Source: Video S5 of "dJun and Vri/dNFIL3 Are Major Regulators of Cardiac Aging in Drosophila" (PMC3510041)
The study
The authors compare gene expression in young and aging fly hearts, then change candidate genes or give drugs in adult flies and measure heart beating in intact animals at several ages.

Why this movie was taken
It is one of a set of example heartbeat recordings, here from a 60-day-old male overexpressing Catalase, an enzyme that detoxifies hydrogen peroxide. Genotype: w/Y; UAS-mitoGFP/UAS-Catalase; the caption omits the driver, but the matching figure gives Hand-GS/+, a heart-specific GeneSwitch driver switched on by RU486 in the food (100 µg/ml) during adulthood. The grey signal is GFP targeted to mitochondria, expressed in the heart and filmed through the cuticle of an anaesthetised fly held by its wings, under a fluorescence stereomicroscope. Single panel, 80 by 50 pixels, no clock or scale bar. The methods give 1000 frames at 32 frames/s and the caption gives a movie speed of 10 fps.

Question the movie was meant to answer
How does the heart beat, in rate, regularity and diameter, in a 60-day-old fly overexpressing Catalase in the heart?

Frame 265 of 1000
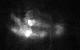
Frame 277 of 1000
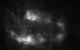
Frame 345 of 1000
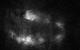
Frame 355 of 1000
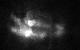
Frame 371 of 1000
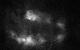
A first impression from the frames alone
The end that contracts first alternates, producing two mirror-image shapes. Frames: at 289, 381 and 472 the tapering end is narrowed while the wide region is open or only partly narrowed. At 305, 411 and 457 the wide region is tightly squeezed while the tapering pair stays apart. At 439 the wide region is just starting to narrow and the tapering end is stretched. My earlier notes place these states in bouts and put four-frame intervals mostly in the tapering-led bouts. Known: insect hearts, including the fly heart, can reverse beat direction. Inference: two pacing sites exchange control within one short recording of a 60-day-old heart, and whichever end fires first loads the other with hemolymph. Frequent switching could be an aging or Catalase-related feature that rate and diameter scores would miss. Caution: a single mixed shape can be early in a beat from one end or late in a beat from the other, so direction depends on temporal order at very few images per beat.

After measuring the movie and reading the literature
Old fly heart repeatedly reverses its beat direction
In this one 60-day-old fly, some heartbeats start at the wide end of the filmed chamber and others at the narrow end, in alternating runs of a few to a dozen beats; periodic beat reversal of this kind is already known in healthy young flies.

What could not be tested comes first. One chamber of one fly was filmed, every second frame was available, and nothing electrical was recorded. Pacing sites, whole-heart wave direction and any effect of age or Catalase are therefore untested.

The first reader saw two mirror-image shapes, one with the wide region squeezed and the narrow end open, the other the reverse. They are real. Wall separation at the two ends forms one filling line and two separate branches, and the named frames fall where expected; 472 does so weakly.

A single mixed shape could be early in one kind of beat or late in the other. Temporal order separates these. Early wide-first frames precede full contraction in 20 of 22 cases and late ones in 0 of 36. Early narrow-first frames precede it in 10 of 12 and late ones in 0 of 18. One constant wave cannot run both branches from dilated to contracted. The weak points are on the narrow-first side: only 7 of 12 early frames follow clear dilation, and the wide end is over-stretched in only 3 of 12.

Directions come in bouts: 68 wide-first and 43 narrow-first beats, with 21 switches against about 53 by chance. This holds for two width measures and three thresholds, but not for the strictest (44 beats, p=0.10). Two fitted-line classifiers found no bouts; they disagree with each other about which direction dominates, and I distrust them. Narrow-first bouts are faster, 4.8 against 6.0 frames per beat.

In Fig. 1 and Text S1 the filmed wide chamber is probably anterior, so narrow-first beats are probably anterograde and wide-first beats retrograde. That is inference, as is fluid loading of the second end.

A test that succeeds on this movie found no two-direction bouts in 0 of 5 others. Three are too noisy to count, and in the 60-day control and EUK-8 movies direction stays undetermined. So repetition is not shown, and absence is not proved.

The source paper measures a single pixel row and does not discuss direction; Figures 1, 2, S2, S3 and S4 cannot show it. The phenomenon is established: PMC5362267 separates anterograde and retrograde epochs and points out periodic reversal in a 10-day wild-type fly. This is most likely normal reversal, caught in an old Catalase fly. The remaining methodological thought, that two direction-specific periods could inflate an arrhythmicity index, is weakened by this movie's own low value of about 0.25.

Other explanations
1) One constant wave direction, the other shape being late relaxation (about 0.05): against, early frames precede full systole 20/22 and 10/12, and late frames 0/36 and 0/18; for, early R is preceded by clear dilation in only 7/12. 
2) Aliasing at 2-3 samples per beat (about 0.04): blurs single beats, especially R, but cannot make two distinct branches. 
3) Movement, focus or tilt (about 0.02): the two ends deviate oppositely and return to one filling line; not tested separately. 
4) Local ectopic firing or conduction block instead of whole-heart reversal (about 0.1 as a component): not excludable from one chamber; bouts of up to 10-12 beats favour reversal. 
5) An age- or Catalase-related feature (about 0.07): untested with 1 fly; 10-day wild-type flies also reverse (PMC5362267). Anaesthesia and UV are uncontrolled.

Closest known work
PMC5362267 (opened; eLife 2017): segments heartbeats of intact flies into anterograde and retrograde epochs and points out 'the periodic reversal in the direction of heartbeat peristalsis' in a 10-day wild-type female. Same: alternating direction in epochs in intact adult Drosophila. Differs: unanaesthetised young female at high resolution; here one anaesthetised 60-day Catalase male. Left as new: only this case, and its direction-specific periods, which I did not find in the passages read. 
Wasserthal 2007 and Dulcis & Levine 2005 (retrograde contractions started by glutamatergic innervation): titles in that reference list only, not opened; they may already report direction-specific rates. 
PMC6121077 and PMC2944847 (abstracts): mosquito hearts alternate direction. PMC3713048 (abstract): triethylamine changes mosquito heart rate and share of anterograde beating.

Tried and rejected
Duplicate or spliced frames: none among kept frames. Even frames are not available. PC-based and fitted-line classifiers gave opposite U/R balances on the main movie (149/21 and 27/126) and no bouts; rejected as mis-calibrated, but reported. A fixed two-point line recovers the main result with two width measures and was then applied to five other movies without finding two-direction bouts. Reading direction from single stills was rejected. Attribution to ageing or Catalase was rejected as untested.

